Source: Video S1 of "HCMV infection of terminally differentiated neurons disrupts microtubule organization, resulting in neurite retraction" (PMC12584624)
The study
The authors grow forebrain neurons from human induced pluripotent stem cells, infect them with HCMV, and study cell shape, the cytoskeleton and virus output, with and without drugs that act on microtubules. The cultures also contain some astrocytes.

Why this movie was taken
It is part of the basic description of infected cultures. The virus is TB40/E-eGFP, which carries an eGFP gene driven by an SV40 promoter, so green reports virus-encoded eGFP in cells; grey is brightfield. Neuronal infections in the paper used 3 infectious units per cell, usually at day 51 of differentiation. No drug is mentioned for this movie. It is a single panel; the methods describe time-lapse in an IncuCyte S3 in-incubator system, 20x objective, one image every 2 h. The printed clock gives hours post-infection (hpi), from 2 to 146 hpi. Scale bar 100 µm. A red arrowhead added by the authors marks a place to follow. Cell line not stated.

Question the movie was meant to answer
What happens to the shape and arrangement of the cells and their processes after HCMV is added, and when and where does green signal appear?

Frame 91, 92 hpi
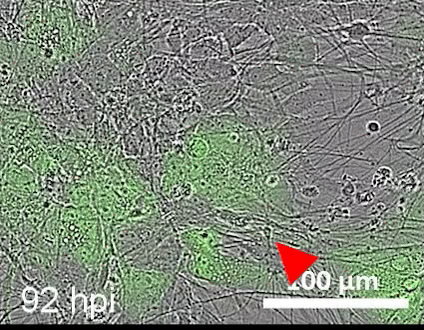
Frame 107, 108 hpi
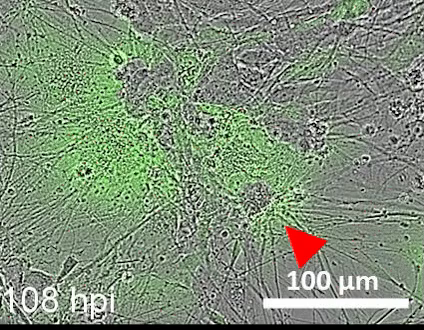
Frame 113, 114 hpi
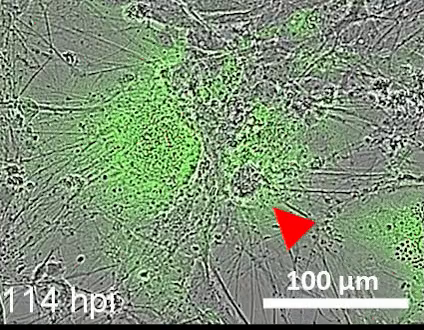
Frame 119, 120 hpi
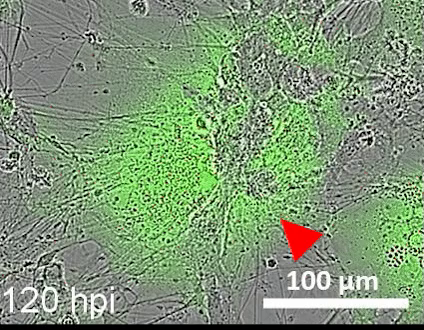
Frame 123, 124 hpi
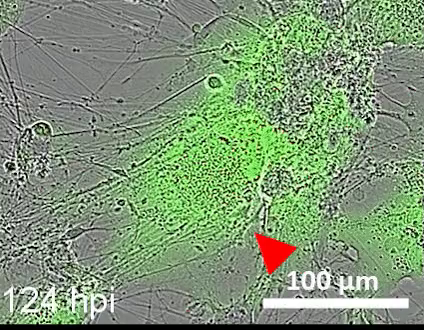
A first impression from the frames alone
Two infected territories touch and part, then join about 40 h later when the neurite band between them gives way. Seen: a dim eGFP sheet links the territories at 80-82 hpi, and an eGFP-poor seam lies between them again by 88-92. The seam of cells and neurites persists to 120-122, shrinks to a short refractile strand at 124, and is no longer distinct by 128, when eGFP is continuous across it. Inference: both sides express viral genes at the first contact, so expression alone is not sufficient for lasting union. The band may be a physical barrier to membrane contact, or late glycoproteins may not yet be abundant. Overlap without fusion can explain the first event and perhaps the second.

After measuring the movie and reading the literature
Two infected patches become continuous after 124 hours
In one movie, two glowing patches of virus-infected cells are linked by a dim sheet at about 80 hours, then show a darker line between them, and become continuous from 124 hours to the end, but whether they truly fuse cannot be told.

What cannot be tested comes first: this movie has no membrane label, nuclear stain, second colour or fusion reporter. Whether cells fused, whether a tissue band blocked them, and whether fusion proteins were scarce are all open. There is one border, in one field, in one movie.

What is seen. From about 74 hpi a dim green sheet lies between a left and a central infected territory. At 80-82 hpi it meets the central territory with no darker gap (0.91-0.98 of the sheet's level), and by 88-92 hpi a darker seam separates them (0.35-0.39). The reader's description is right so far. Two facts weaken 'touch and part'. The narrowest point loses only a few grey levels (18-20 to 14-16) while the sheet doubles in brightness (18-23 to 38-41), so much of the seam emerges because its surroundings brighten. And the 84 hpi exposure, between the two states, is globally dim. I first argued that a fixed edge was present throughout. A direct test did not support this: the steepest edge wanders over 36 pixels, and the sheet matches the left territory's continuity only by 92 hpi. A standing border beside a brightening cell remains my preferred reading, at about 55%, with real contact and withdrawal at about 33%.

The join is firmer. Left and central territories fall short of continuity in 22 of 22 exposures from 76 to 122 hpi (0.31-0.82) and reach it in 12 of 12 from 124 to 146 (0.98-1.27). The seam is uneven before that: 98 hpi is 0.82 with some values above 1, and 106-108 hpi are 0.64-0.75. The rise begins at 120 hpi, and a refractile strand remains at 124.

What it means. As green becomes continuous, the mass contracts and non-green tissue leaves the line. That is a coincidence in time, seen once. Fusion (about 50%) and overlap or close apposition (about 45%) cannot be separated, because both sides already had similar brightness. A second link, to the lower-right territory, rose to 0.70 and receded to 0.15, so green links here can be undone, though that one never became continuous.

The authors show this movie as a growing syncytium and attribute fusion to viral surface proteins. All seven figures were viewed; none follows a border between territories. The same group already reported neuronal syncytia, and late syncytia, with adjacent infected cells not necessarily fusing together, were discussed in epithelial cells. What remains new is the live timing of one border, with its cause unknown.

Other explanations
1) Two infected cells truly touch and withdraw without fusion: about 33%. For: no dark gap at 80-82 h, clear gap at 88-92 h. Against: narrowest green falls by only a few levels, and the dim 84 h exposure hides the change.
2) Brief fusion then reversal: about 2%. Against: sheet 18-23 beside central 43-55 at 80-82 h, with no evening out.
3) Focus, exposure or compositing makes the seam: about 10%. For: dim 84 h image, lossy composite, exposure-to-exposure swings (0.82 at 98 h, 0.50 at 100 h). Against: 22 of 22 before and 12 of 12 after fall on different sides of 0.9.
4) Neurite/cell band as physical barrier to union: untested. For: the non-green band leaves the line as green joins. Against: one case, no perturbation, and everything contracts together.
5) Too little fusion glycoprotein at 80 h: untested, no marker.
A second green link (central to lower-right) rises to 0.70 at 124 h and falls to 0.15 by 130 h. It shows that links can recede, but it never reached continuity, so it is a weaker counterexample to fusion than I first stated.

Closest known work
Nearest in system: PMC10746155 (opened by keyword): same group, HCMV-infected forebrain neurons form Tuj1-positive syncytia; IncuCyte every 2 h and a Movie S1 (not viewable here). Same cells and fusion claim; passages read do not follow meeting territories.
Nearest in idea: PMC7232150 (opened by keyword): TB40/E syncytia in ARPE-19 appear only late, so new glycoproteins are probably needed, and fusion is argued to be likelier between infected and uninfected cells than between adjacent infected cells. Differs: epithelial cells, fixed endpoints.
Left as new: only the live timing of one border in neurons, with fusion unproven.
Others: PMC12584624 (source, opened). PMC8708767 (opened by keyword): strain and fibroblast dependence, endpoint. PMC8537622 (review, opened by keyword): fusion needs enough fusogen and 10-20 nm apposition. PMC12090739 (opened by keyword): expressed gB and gH/gL make syncytia over 2-3 days. PMC10142178 (opened by keyword): dual split protein fusion reporter. PMC4690882 (abstract only): HIV syncytia making transient contacts.

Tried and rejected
Phase-correlation registration: unstable shifts, replaced by jittered hand seeds. Straight-line minimum: same direction, noisier. eGFP equalisation at 124 h: uninformative, sides already alike. 84 hpi excluded as dim.
Withdrawn after retesting: (a) my statement that the central territory's edge stays in nearly the same place, since the measured edge wanders 163-199 px; (b) that the sheet is part of the left territory by 86-88 h; it reaches continuity only at 92 h; (c) that contact hardly existed and 'parting' was marginal: sheet-central continuity at 80-82 h is 0.91-0.98 and drops to 0.35-0.39; (d) the central/lower-right link as a case of continuity reversing, since it peaked at 0.70.

